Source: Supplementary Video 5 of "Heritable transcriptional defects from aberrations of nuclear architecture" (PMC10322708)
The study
The authors induce chromosome mis-segregation in cultured human cells so that some chromosomes end up in micronuclei (MN), small nuclei separate from the primary nucleus. They follow these chromosomes by live imaging and examine their transcription, chromatin marks and DNA damage.

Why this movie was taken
It is one of three examples tracking DNA damage signalling on micronuclear chromosomes. Cells are RPE-1; in most of the study, including by default here, micronuclei were induced by TP53 siRNA, nocodazole block and mitotic shake-off. Four panels: merged (top left), GFP-H2B (chromatin, top right), RFP-NLS (bottom left; its loss from a micronucleus indicates nuclear envelope rupture) and SNAP-MDC1 (bottom right; a protein that binds γH2AX, a DNA damage mark, labelled with JF646 dye). Single channels are inverted greyscale (dark is signal). The merge shows H2B in green; its other colours are not explained. A label marks a micronucleus already ruptured at the start. Spinning-disk confocal, ×40, stated interval 3 min; printed clock 0 to 435 min. The printed scale bar is 50 µm, which looks too large for these nuclei.

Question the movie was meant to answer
Where and when does SNAP-MDC1 signal appear in the micronucleated cell and any progeny, and how does it relate to the chromosome from the micronucleus?

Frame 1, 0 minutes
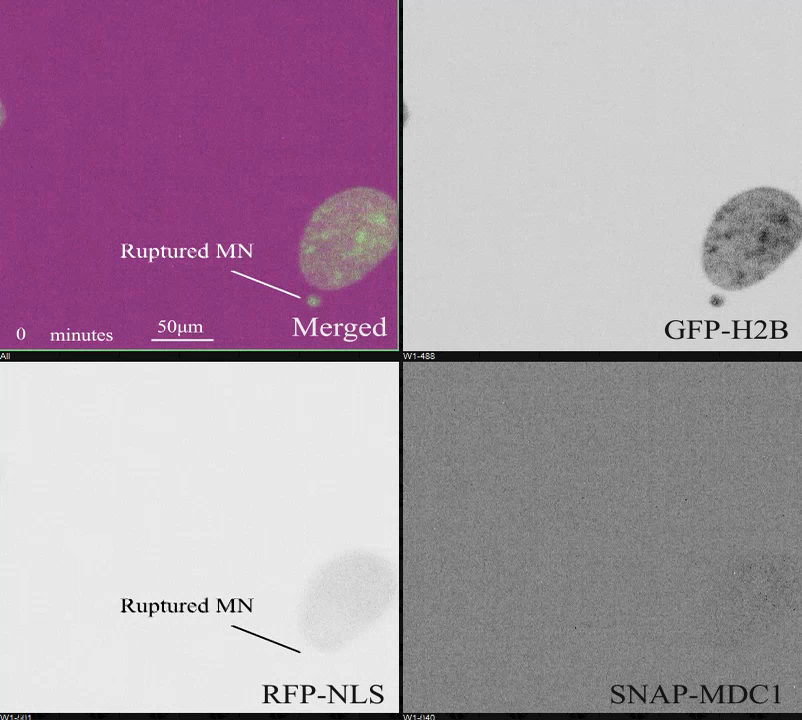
This RPE-1 cell carries its genome in two compartments: a primary nucleus and, just beside it, a micronucleus that probably holds one or a few chromosomes mis-segregated in an earlier division. A nucleus normally keeps its contents by importing proteins through pores in a sealed envelope. Micronuclear envelopes are known from other work to be fragile, and their rupture exposes the chromatin to cytoplasm, halts normal nuclear function and often leads to DNA damage. At breaks, kinases phosphorylate H2AX, and MDC1 binds that mark and recruits repair factors. The experiment asks when MDC1 gathers on this chromosome, and whether the signal follows it through division into a daughter cell.

The cell is now in interphase: H2B fills a smooth, oval primary nucleus with scattered denser chromatin patches. That nucleus retains RFP-NLS, weakly but throughout, so its envelope is intact. The micronucleus contains compact H2B-positive chromatin yet no detectable RFP-NLS, which supports the label that it has already ruptured; when it did so is unknown. MDC1 is at most a faint diffuse haze in the primary nucleus, with no focus at the micronucleus. The DNA there may still be damaged, since MDC1 could be unable to accumulate without nuclear import, or a weak signal could be lost in the noise.

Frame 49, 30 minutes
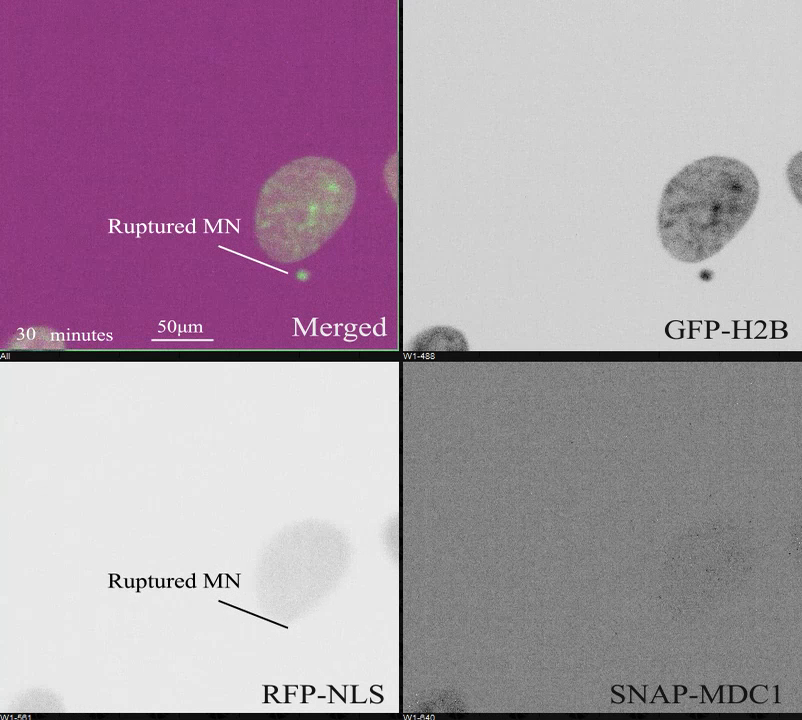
The cell stays in interphase for these 30 minutes, and the micronucleus does not regain a working nuclear compartment. The primary nucleus still holds RFP-NLS throughout, while the micronucleus, still H2B-positive, shows none, so there is no sign of envelope repair or renewed import. Its H2B looks slightly denser than at the start. Chromatin in ruptured micronuclei can compact, but a focus change could produce the same effect.

MDC1 still forms no detectable focus on the micronuclear chromosome. The faint haze in the primary nucleus now looks real, because it stays with that nucleus as the field shifts, and a neighbouring nucleus shows a similar, somewhat stronger signal. MDC1 is therefore present and mostly dispersed in the nucleoplasm, as expected without large sites of damage. Its absence from the micronucleus fits either little γH2AX there or failure to concentrate MDC1 without import; this marker alone cannot separate the two.

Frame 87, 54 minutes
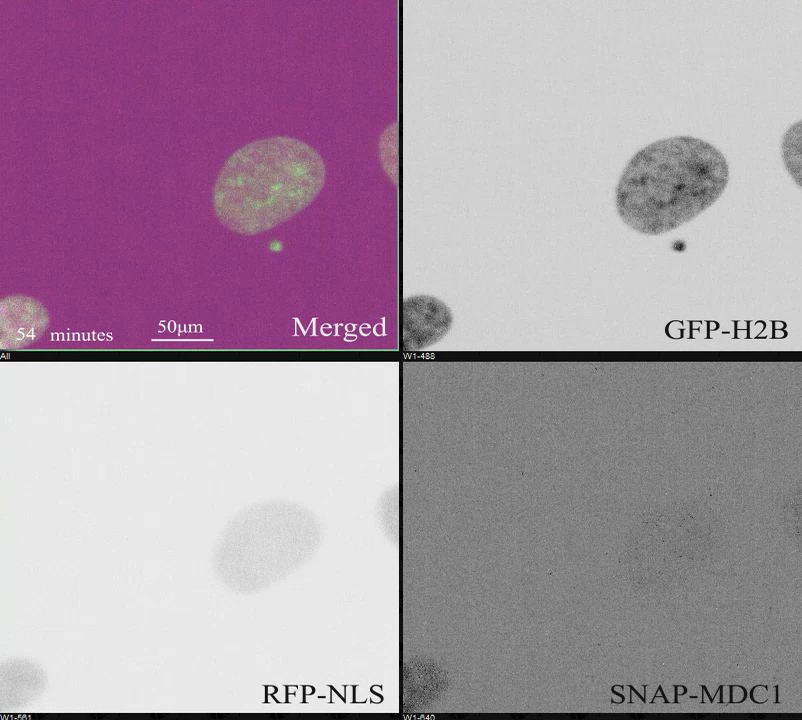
The cell remains in interphase with its genome in two compartments, and the micronucleus shows no recovery. The primary nucleus keeps RFP-NLS, a smooth outline and patchy H2B without mitotic condensation. The micronucleus still lacks detectable RFP-NLS, nearly an hour into the movie, so it has not visibly resumed import. Its H2B remains compact, with no clear further condensation.

The primary nucleus turns gradually and shifts relative to its neighbours. In RPE-1 cells such movement is common and is probably driven by cytoskeletal forces during migration. The micronucleus travels with it, although the gap between them widens slightly, which suggests that the two are carried in the same cytoplasm and not rigidly joined; a fine chromatin link cannot be excluded.

MDC1 remains faint and dispersed in the primary nucleus, with no distinguishable focus on the micronuclear chromosome. Prolonged loss of compartment integrity has therefore not produced detectable MDC1 accumulation there so far, but this still does not show that the DNA is undamaged.

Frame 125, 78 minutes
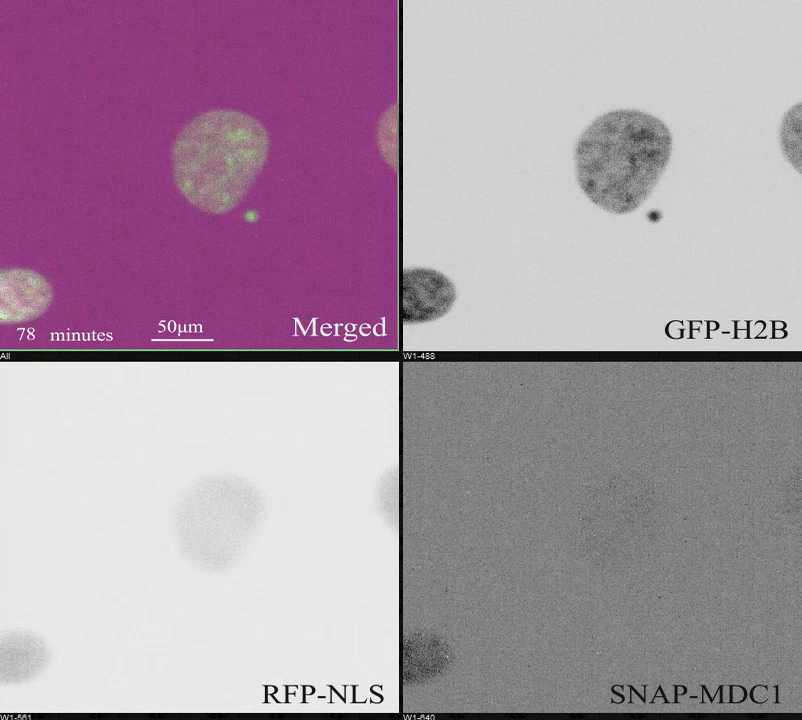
The cell stays in interphase and keeps moving its genome around, but the micronuclear chromosome's state does not change. The primary nucleus moves toward one neighbour, turns, and goes from an elongated oval to a rounder, egg-like outline. Cytoskeletal forces that pull on and relax around the nucleus as the cell migrates probably explain this. Rounding before mitosis is another possibility, but H2B remains patchy without condensed chromosomes and RFP-NLS is still retained, so neither prophase nor envelope breakdown is evident.

The micronucleus keeps pace beside the nucleus, separate and still without detectable RFP-NLS. Its H2B pales and darkens again within minutes, more likely from movement through the focal plane than from chromatin changing compaction; the slight densification noted at 30 minutes is therefore weak evidence of compaction.

MDC1 remains a barely visible haze in the primary nucleus, with no focus on the micronucleus, so interphase still offers no detectable MDC1 accumulation there.

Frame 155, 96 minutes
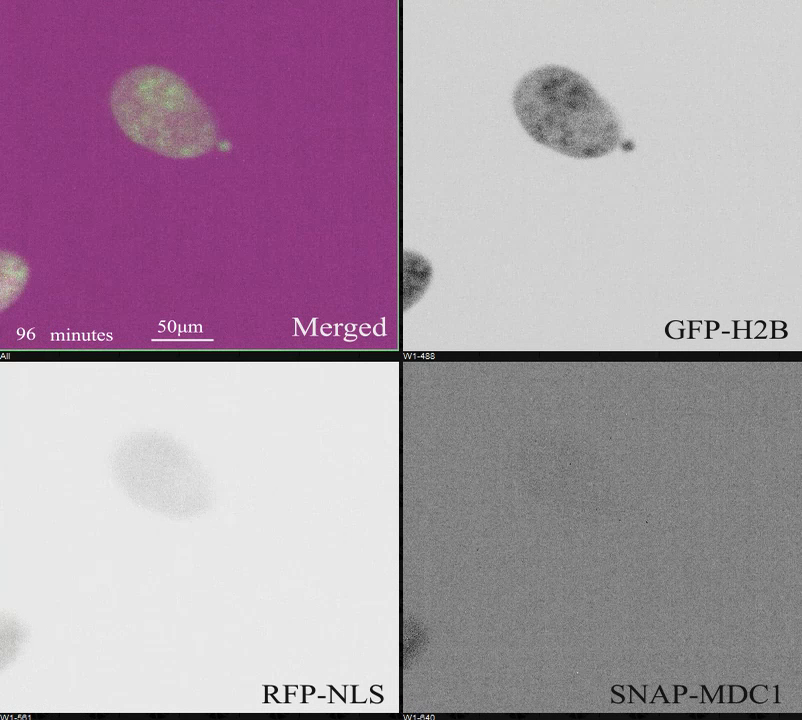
The cell remains in interphase and seems to be migrating, with the micronucleus trailing close behind the primary nucleus. The nucleus moves away from its former position and lengthens again from an egg shape to an oval, its narrower end toward the micronucleus. This reversal weakens the idea that the earlier rounding heralded mitosis; changing cytoskeletal load on a deformable nucleus is more likely. The micronucleus closes the gap until it almost touches the narrow end. A chromatin tether could do this, but no H2B strand is resolved, and shared cytoplasmic forces or overlap in projection would suffice.

Closeness does not mean rejoining: the micronucleus keeps its own outline and shows no RFP-NLS, while the primary nucleus retains it. That signal looks slightly weaker, but the neighbour's does too, so bleaching or focus is likelier than leakage. MDC1 remains barely detectable in the primary nucleus, with no focus on the micronuclear chromosome.

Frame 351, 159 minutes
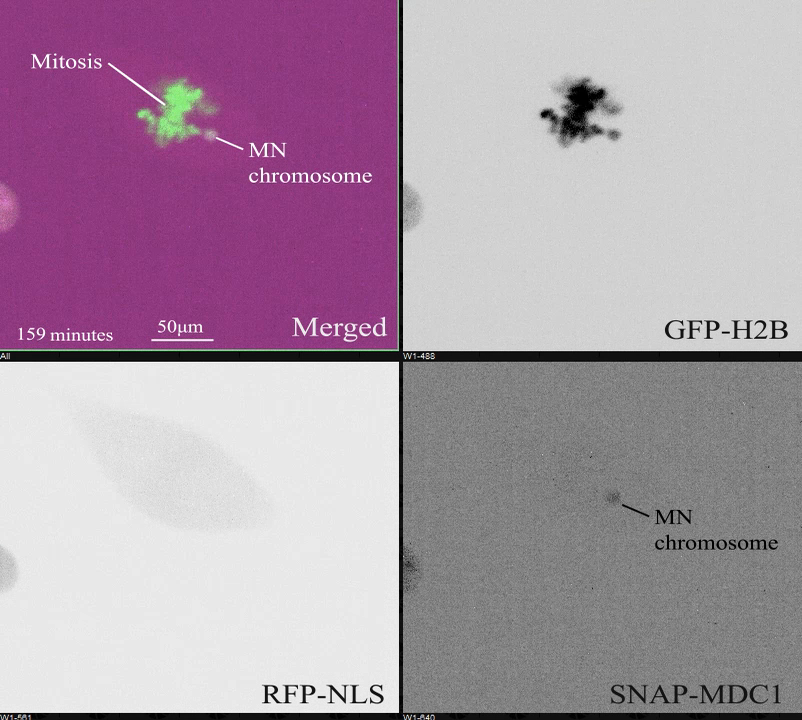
The cell enters mitosis, and MDC1 now gathers on the micronuclear chromosome. From 138 minutes the primary nucleus is rounder with coarser H2B, and by 150 its chromatin is condensed while RFP-NLS is still held inside: prophase. The stronger RFP-NLS and MDC1 haze from 144 minutes appear in a neighbour too, so they are probably an imaging change. At 153 minutes RFP-NLS spills into the cytoplasm, so the envelope is breaking down, yet MDC1 lingers over the primary chromatin. By 156 RFP-NLS fills the still-elongated cell, and by 159 the chromosomes draw closer together, probably as the spindle gathers them, with the micronuclear chromosome at the edge of the mass.

The MDC1 focus, absent at 153 minutes, marks that chromosome at 156; the others show none comparable. It therefore follows envelope breakdown within about 3 minutes, which fits release of nuclear MDC1 onto γH2AX already present and favours the earlier idea of limited access. Alternatively, damage arises at mitotic entry, as reported for chromosomes from intact micronuclei (PMC7347108); timing alone cannot decide. The micronuclear H2B is also paler than its condensed neighbours, suggesting incomplete condensation, although focus may contribute.

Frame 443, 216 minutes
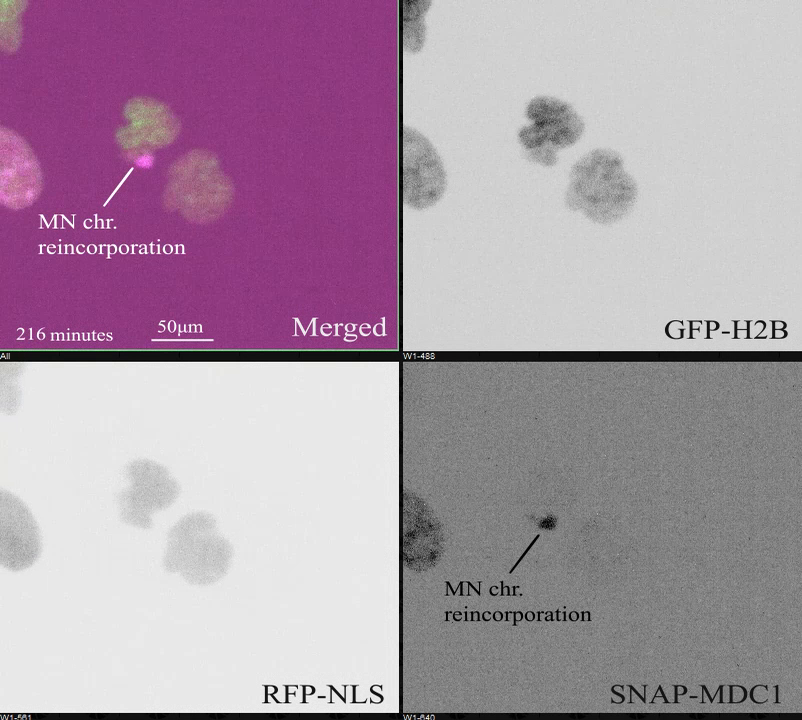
The cell completes mitosis, and one daughter inherits the MDC1-marked micronuclear chromosome and takes it into its new nucleus. Most chromosomes are aligned by 174 minutes while this one stays beside the plate; micronuclear chromatids often build poor kinetochores (PMC6051344). Its MDC1 focus halves at 174 to 177 minutes and recovers by 183. Its H2B is still visible at 174, so loss of focus alone is a weak explanation. By 189 the sister sets have separated, with the pale chromosome at the edge of one, and by 192 a furrow has parted the cytoplasmic RFP-NLS.

MDC1 reaches more than twice its prometaphase peak by 192 minutes, before RFP-NLS begins returning to the chromatin at 198 and fills both nuclei by 207. Renewed import therefore did not start this rise; changing damage signalling in anaphase or new damage could. The focus persists at 216 in a lobe containing both H2B and RFP-NLS, which supports reincorporation, although projection cannot prove continuity. The sister set carries only a weak, brief patch at 192 to 198 minutes, then haze, so nearly all the signal follows one set. In other cells, fragments of shattered micronuclear chromosomes cluster and go mostly to one daughter (PMC10307639); under-replication or missegregation of both chromatids would also fit.

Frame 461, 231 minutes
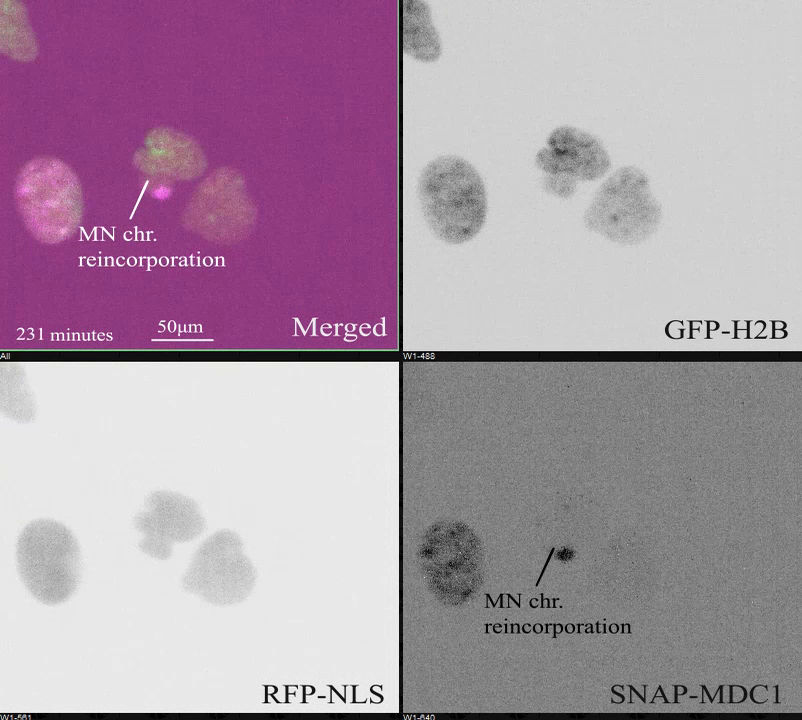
The two daughters settle into early interphase, and the MDC1 mark on the former micronuclear chromosome persists rather than dissolving as the nucleus recovers. The focus stays compact in the same lobe, toward its outer end, for all 15 minutes, while the lobe swells and rounds slightly. RFP-NLS remains in the lobe, so its envelope is sealed and importing, unlike that of the old micronucleus; a narrow neck or overlap still leaves full continuity with the main nucleus unproven. Lobe H2B is paler than in the rest of the nucleus, perhaps because the chromatin is looser or the lobe thinner.

MDC1 fills only part of the lobe, so the damage signal is concentrated there, probably where γH2AX is dense. Its persistence suggests that regaining a nuclear environment does not quickly clear the damage. The sister nucleus spreads slightly but shows only weak haze. An uninvolved neighbour carries several MDC1 foci in an intact nucleus, so foci alone do not identify micronuclear chromatin; the tracked history does.

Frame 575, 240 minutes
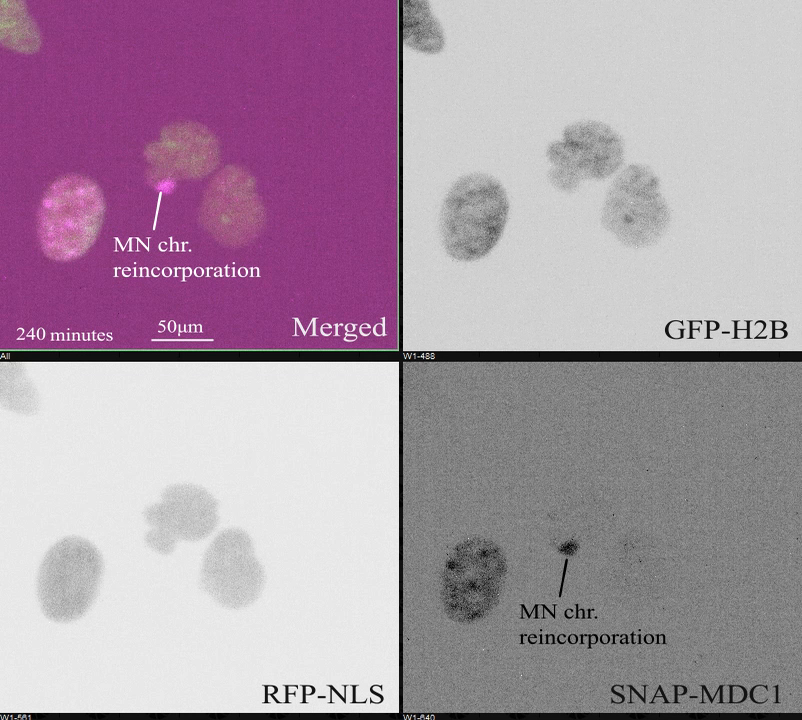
The daughter nucleus carrying the former micronuclear chromosome keeps opening up as early interphase proceeds. Its main body broadens and rounds, and the dense H2B patch beside the lobes fades into a more even texture. Continued decondensation and spreading of the nucleus probably explain this, although an unfolding overlap or a focus change could contribute.

The marked lobe now looks more broadly joined to that body in H2B, while RFP-NLS remains in both. This modestly strengthens the case for reincorporation, but a notch persists and a continuous envelope is still not resolved.

MDC1 does not spread as the surrounding chromatin loosens: it stays in one compact focus near the lobe's outer edge. It is therefore probably held by a lasting γH2AX domain on this chromosome, with no sign yet of clearance. The sister also contains a dense H2B spot but shows no matching MDC1 focus, so compact chromatin alone does not account for the signal.

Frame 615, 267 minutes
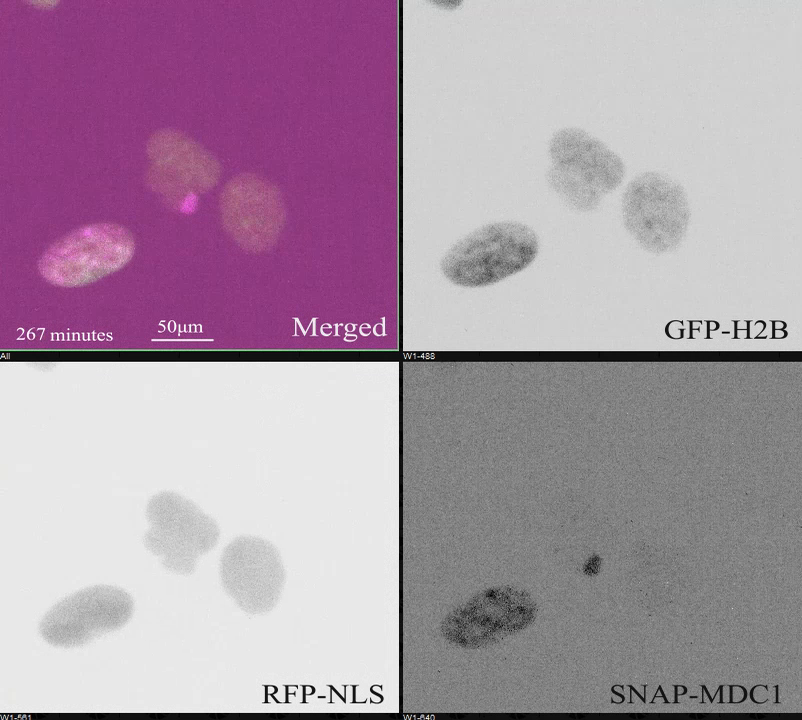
The daughter nucleus continues to remodel, and the lobe carrying the former micronuclear chromosome becomes a broad part of it. The clefts grow shallower over these 27 minutes, and H2B and RFP-NLS now run across a wide junction into the lobe, though a notch remains. This strengthens the case for reincorporation, probably through chromatin loosening and the nucleus swelling and flattening; a single envelope is still inferred. H2B also pales in both daughters but not in the neighbour, which fits continued decondensation or flattening better than bleaching.

MDC1 stays in one patch at the nuclear edge, now on the lobe's side nearer the sister, probably because the nucleus turns. Its length stays within about 1.3 to 1.5 times its width and its total signal is steady, so the damaged chromatin shows no clear unfolding while the nucleus around it opens up. Damage signalling thus outlasts structural integration by this point. The sister still shows only haze, while the neighbour's MDC1 pattern shifts as that nucleus rotates.

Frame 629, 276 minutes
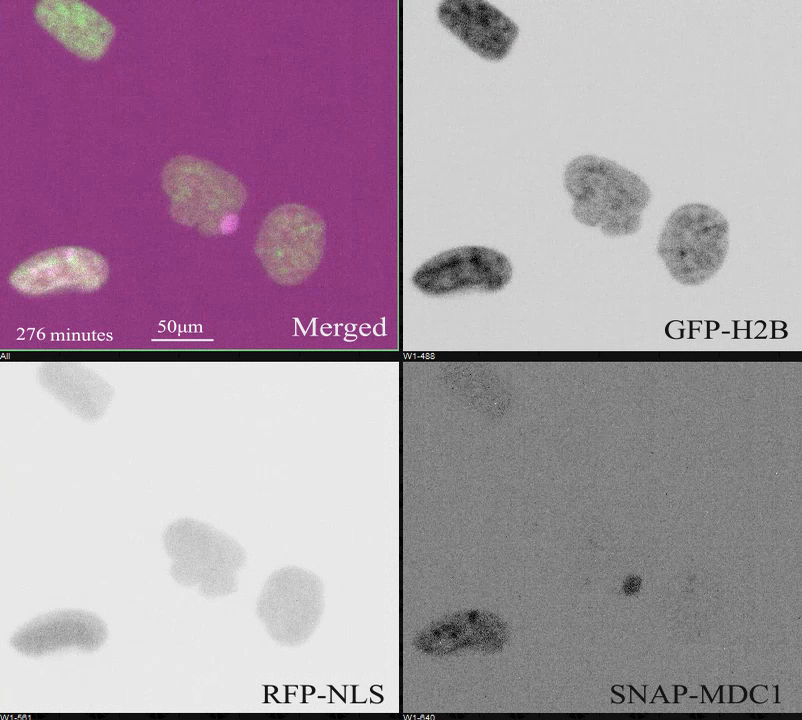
The daughters continue through early interphase and move apart, with the gap between their nuclei widening as each probably spreads and begins to migrate. The former micronuclear chromosome stays with its nucleus: H2B and RFP-NLS still run across the broad junction into the lobe, though the notches persist, so the nucleus remains misshapen after apparent reincorporation.

MDC1 persists as one compact patch at the lobe's edge facing the sister, with no sustained fading. The damage domain therefore appears stable and confined. The sister has only haze and a barely detectable speck, while a nucleus entering the field has diffuse MDC1 without an obvious focus.

H2B now darkens and pales together in every nucleus at successive time points while RFP-NLS holds steady, which points to focus in that channel alone. Compared at matching moments, both daughters are still paler than before relative to the neighbour, so modest decondensation or flattening remains plausible.

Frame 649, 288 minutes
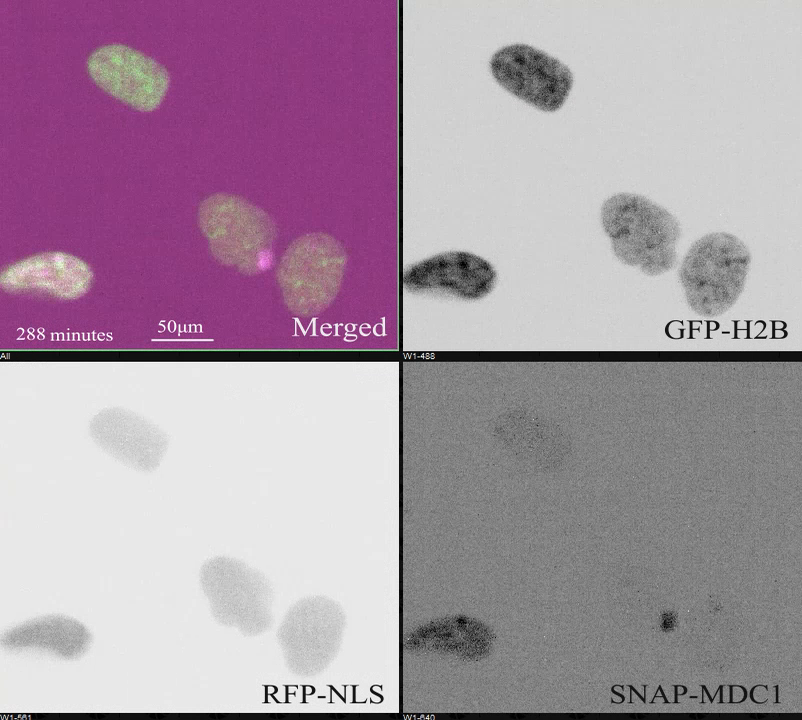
The daughters remain in early interphase, and the former micronuclear chromosome keeps its damage mark as its nucleus moves and changes shape. The marked nucleus travels faster than its sister in the same direction, closing the gap between them until the lobe nearly meets the sister nucleus; the separation noted at 276 minutes was therefore temporary. The nucleus that entered the field travels the same way, whereas the long-standing neighbour does not, so field drift may add to this displacement, but the narrowing gap is a real relative movement, probably from cell migration.

The marked nucleus narrows and its inner cleft becomes shallower. RFP-NLS and H2B stay continuous into the lobe, supporting lasting reincorporation, while cytoskeletal forces probably reshape the nucleus.

MDC1 remains one compact patch at the lobe's edge, with no sustained fading about 100 minutes after the sister chromosome sets were seen apart. The sister's faint speck now appears to move with its nucleus, so it may be a small, real damage site, but nothing links it to the micronuclear chromosome.

